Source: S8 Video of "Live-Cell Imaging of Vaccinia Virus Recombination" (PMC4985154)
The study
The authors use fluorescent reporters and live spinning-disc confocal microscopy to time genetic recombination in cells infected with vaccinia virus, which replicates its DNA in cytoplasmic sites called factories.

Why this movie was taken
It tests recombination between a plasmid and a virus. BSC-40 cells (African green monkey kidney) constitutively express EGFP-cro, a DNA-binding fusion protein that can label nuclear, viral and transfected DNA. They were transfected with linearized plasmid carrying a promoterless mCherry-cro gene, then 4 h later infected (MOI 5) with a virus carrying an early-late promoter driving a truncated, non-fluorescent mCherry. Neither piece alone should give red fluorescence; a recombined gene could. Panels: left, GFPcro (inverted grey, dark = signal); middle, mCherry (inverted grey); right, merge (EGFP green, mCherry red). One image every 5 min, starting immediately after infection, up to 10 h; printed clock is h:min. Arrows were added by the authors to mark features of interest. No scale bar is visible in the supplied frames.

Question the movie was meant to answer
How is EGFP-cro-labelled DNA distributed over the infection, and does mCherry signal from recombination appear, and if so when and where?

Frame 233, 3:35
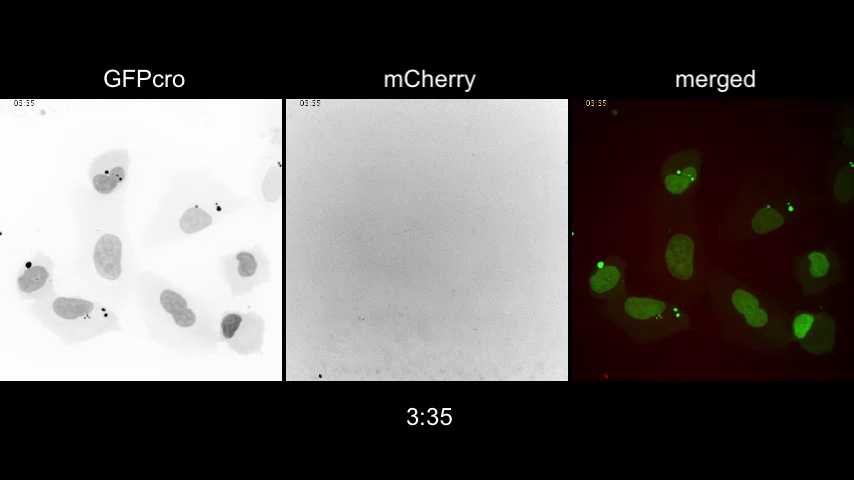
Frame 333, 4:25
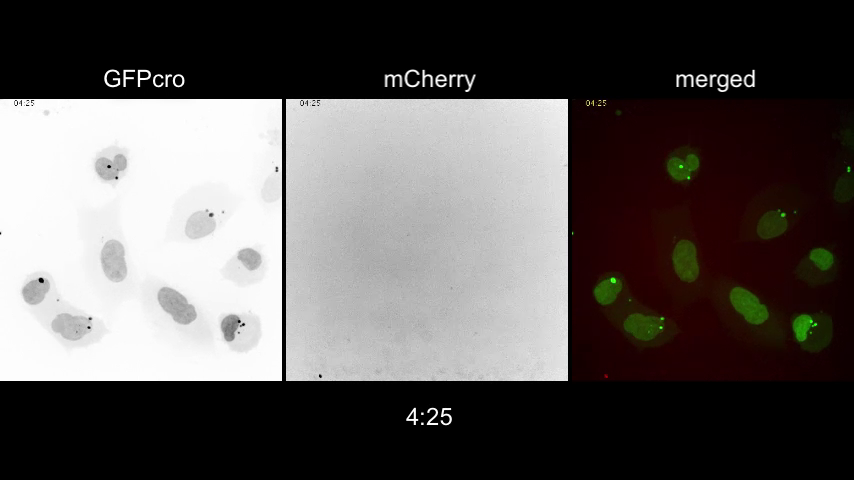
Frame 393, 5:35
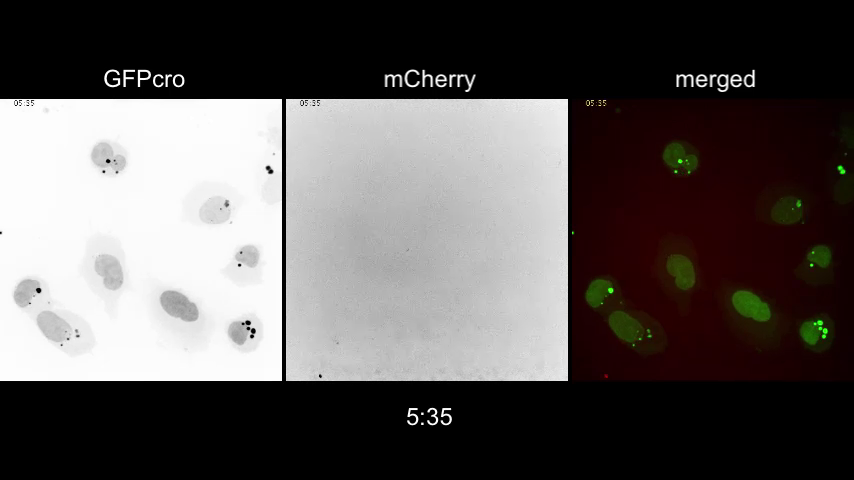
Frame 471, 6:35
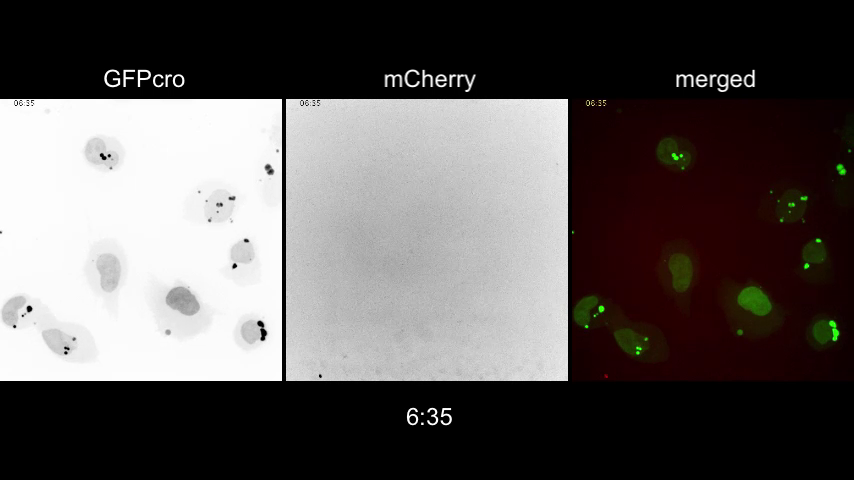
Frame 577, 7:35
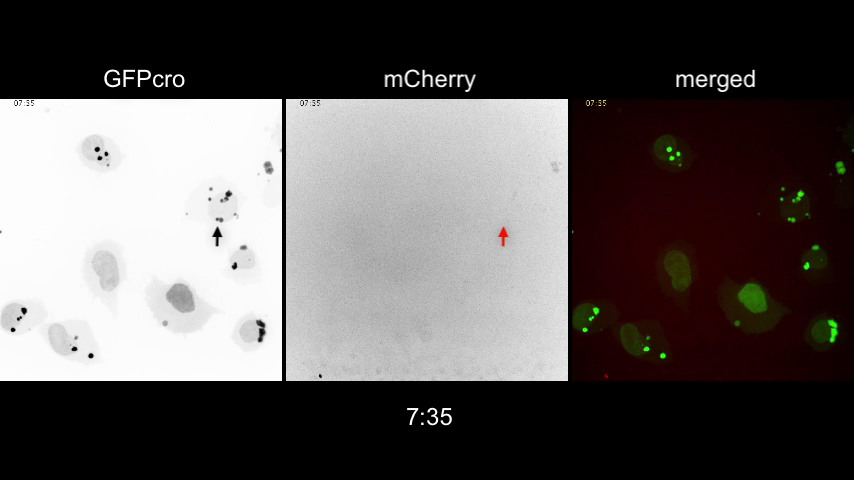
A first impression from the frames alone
A compact plasmid aggregate loosens and divides just before many small factories appear, in the cell that later has strong mCherry-cro. Seen: the dense aggregate reaches the nucleus by 4:25 and is paler, granular and multi-part from about 4:50. Small EGFP-cro specks then appear around the nucleus from about 5:40 and grow into roughly eight to ten bodies, more than in any other cell, and mCherry follows from 7:45. Inference: viral early proteins, replication or transport forces may open and scatter plasmid, seeding or feeding many factories and giving recombination more chances. Dispersal, rather than plasmid amount, could be the limiting step. Alternatives are a focus change, or independent viral genomes that founded the factories by coincidence.

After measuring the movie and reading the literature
Plasmid clump turns lumpy; factories appear elsewhere
In one vaccinia-infected cell a clump of introduced DNA dims for hours, becomes lumpy and then brightens, but the small virus factories around the nucleus start no closer to it than chance, and another cell with only two or three bodies turned red first.

The first reader proposed that a plasmid clump coming apart seeded many factories and helped recombination. Part of the picture is right; the story is not supported. No plasmid-specific label, z-series or uninfected transfected control exists here, so the content of each body is untested.

The clump in the target cell does change. It reaches the nucleus by 4:25 and is lobed by about 4:45-5:00. But dimming is a long slope beginning in the first hours, seen in 3 of 4 scorable plasmid cells; clear lobing occurs in 1 of 5, with two others too saturated to exclude it. Some of the lumpiness is a second plasmid-like body joining it. The cluster then doubles in signal by 6:00 and separates into two groups at 6:05, where detachment of the second body fits as well as division. A main plasmid body brightens after its low point in 4 of 5 plasmid cells; in the lower-left cell the bodies met and faded instead. Growth fits known copying of transfected DNA in factories, but here that is inferred.

The perinuclear specks start near the detection limit. Five early ones are no closer to the cluster than random points (p=0.33 over the cell, 0.78 around the nucleus), though five is few. The authors mark a first factory at 4:05, away from the clump and before lobing. The target's 8-10 bodies are the most in this field (others 2-5), yet plasmid-free cells in S2 and S4 reach similar numbers. Independent viral genomes suffice.

Dispersal does not cleanly predict red signal. Of three red cells, the right-edge one, with only two or three bodies and no dispersal seen, turns red first, about 40 minutes before the target; its bodies cross the frame border, so their history is inferred. The left cell keeps one clump and is weakly red. In the other direction, the target has the most factories and is redder than the left cell, and the upper-left cell with an intact clump stays dark. Three red cells cannot settle this.

Rounding of the cell and EGFP-cro bleaching or redistribution may contribute. A host protein that clumps cytosolic DNA and a viral kinase opposing it could loosen plasmid, but this is untested.

The source paper shows this cell in Fig 5B and explains plasmid bodies and timing, without discussing clump fate in the passages read. What remains is a small lead: some plasmid clumps may be remodelled before they brighten.

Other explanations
1. Plasmid scatter seeds or feeds most factories: about 10%. For: timing; highest body count and strong red in the same cell; one near speck continues an older mobile speck. Against: speck distances at chance, cluster gains signal, plasmid-free cells make similar numbers.
2. Virus-driven loosening without seeding, such as viral B1 kinase releasing the DNA-bridging host protein BAF: about 20% as contributor. For: BAF clusters cytosolic DNA and vaccinia carries a kinase against it. Against: lobing clear in only 1 of 5 plasmid cells (2 clipped); upper-left body does not dim; no BAF label or uninfected control.
3. Bleaching or redistribution of a limited EGFP-cro pool: about 50% as contributor to dimming. For: nuclei fade (48 to 39 in the target by 5:15; about 84 to 65 in the left cell, 1:25-5:05). Against: nuclear level in the target is flat (48 to 45) while the clump falls most, 2:40-4:25.
4. Local height change as the cell rounds: about 20% contributor. Lobes last over an hour.
5. B2 and B3 joining and leaving B1, mistaken for division at 6:05: about 60%.

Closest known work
Nearest: PMC1079961 (opened): tagged plasmid accumulates and replicates in vaccinia factories, filmed live; with several factories, not all carry plasmid. Same: plasmid sites growing as factories. Differs: reporter is made by the virus, so the clump before replication was not followed. What is left as new: only the dimming (3 of 4 scorable cells) and lobing (1 of 5) of the visible clump before it brightens.
PMC6964908 (opened): same EGFP-cro cells; factory collision and slow mixing; cites replication of transfected DNA; no clump fate in passages read.
PMC9415595 (opened): review covering transfection recombination and this paper; no clump fate in passages read.
PMC12718190 and PMC7378220 (opened): BAF clusters cytosolic DNA into foci; a VRK kinase reduces clustering; vaccinia relies on a homologue. No live break-up during infection in passages read.
PMC8776997 (abstract only): live plasmid tracking in transfected cells.

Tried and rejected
First mCherry-by-cell script gave no values because of an erosion setting; rerun in a check. Global focus shift rejected. mCherry location within the target cannot place recombination: the cluster-derived body is among the first (14.5 at 7:45) but all scored bodies follow. Brightest-body tracking is imperfect: in the upper-left cell local background fails at 3:35-3:55 because the body lies over the nucleus, and in the lower-left cell it jumps to a new body by about 6:00, so hand-followed zooms were used for the growth and lobing counts. The onset of the left cell's dimming depends on method: from 1:25 by threshold, but only after about 3:10 by local ring. Repeated frames were collapsed to distinct 5-min points.

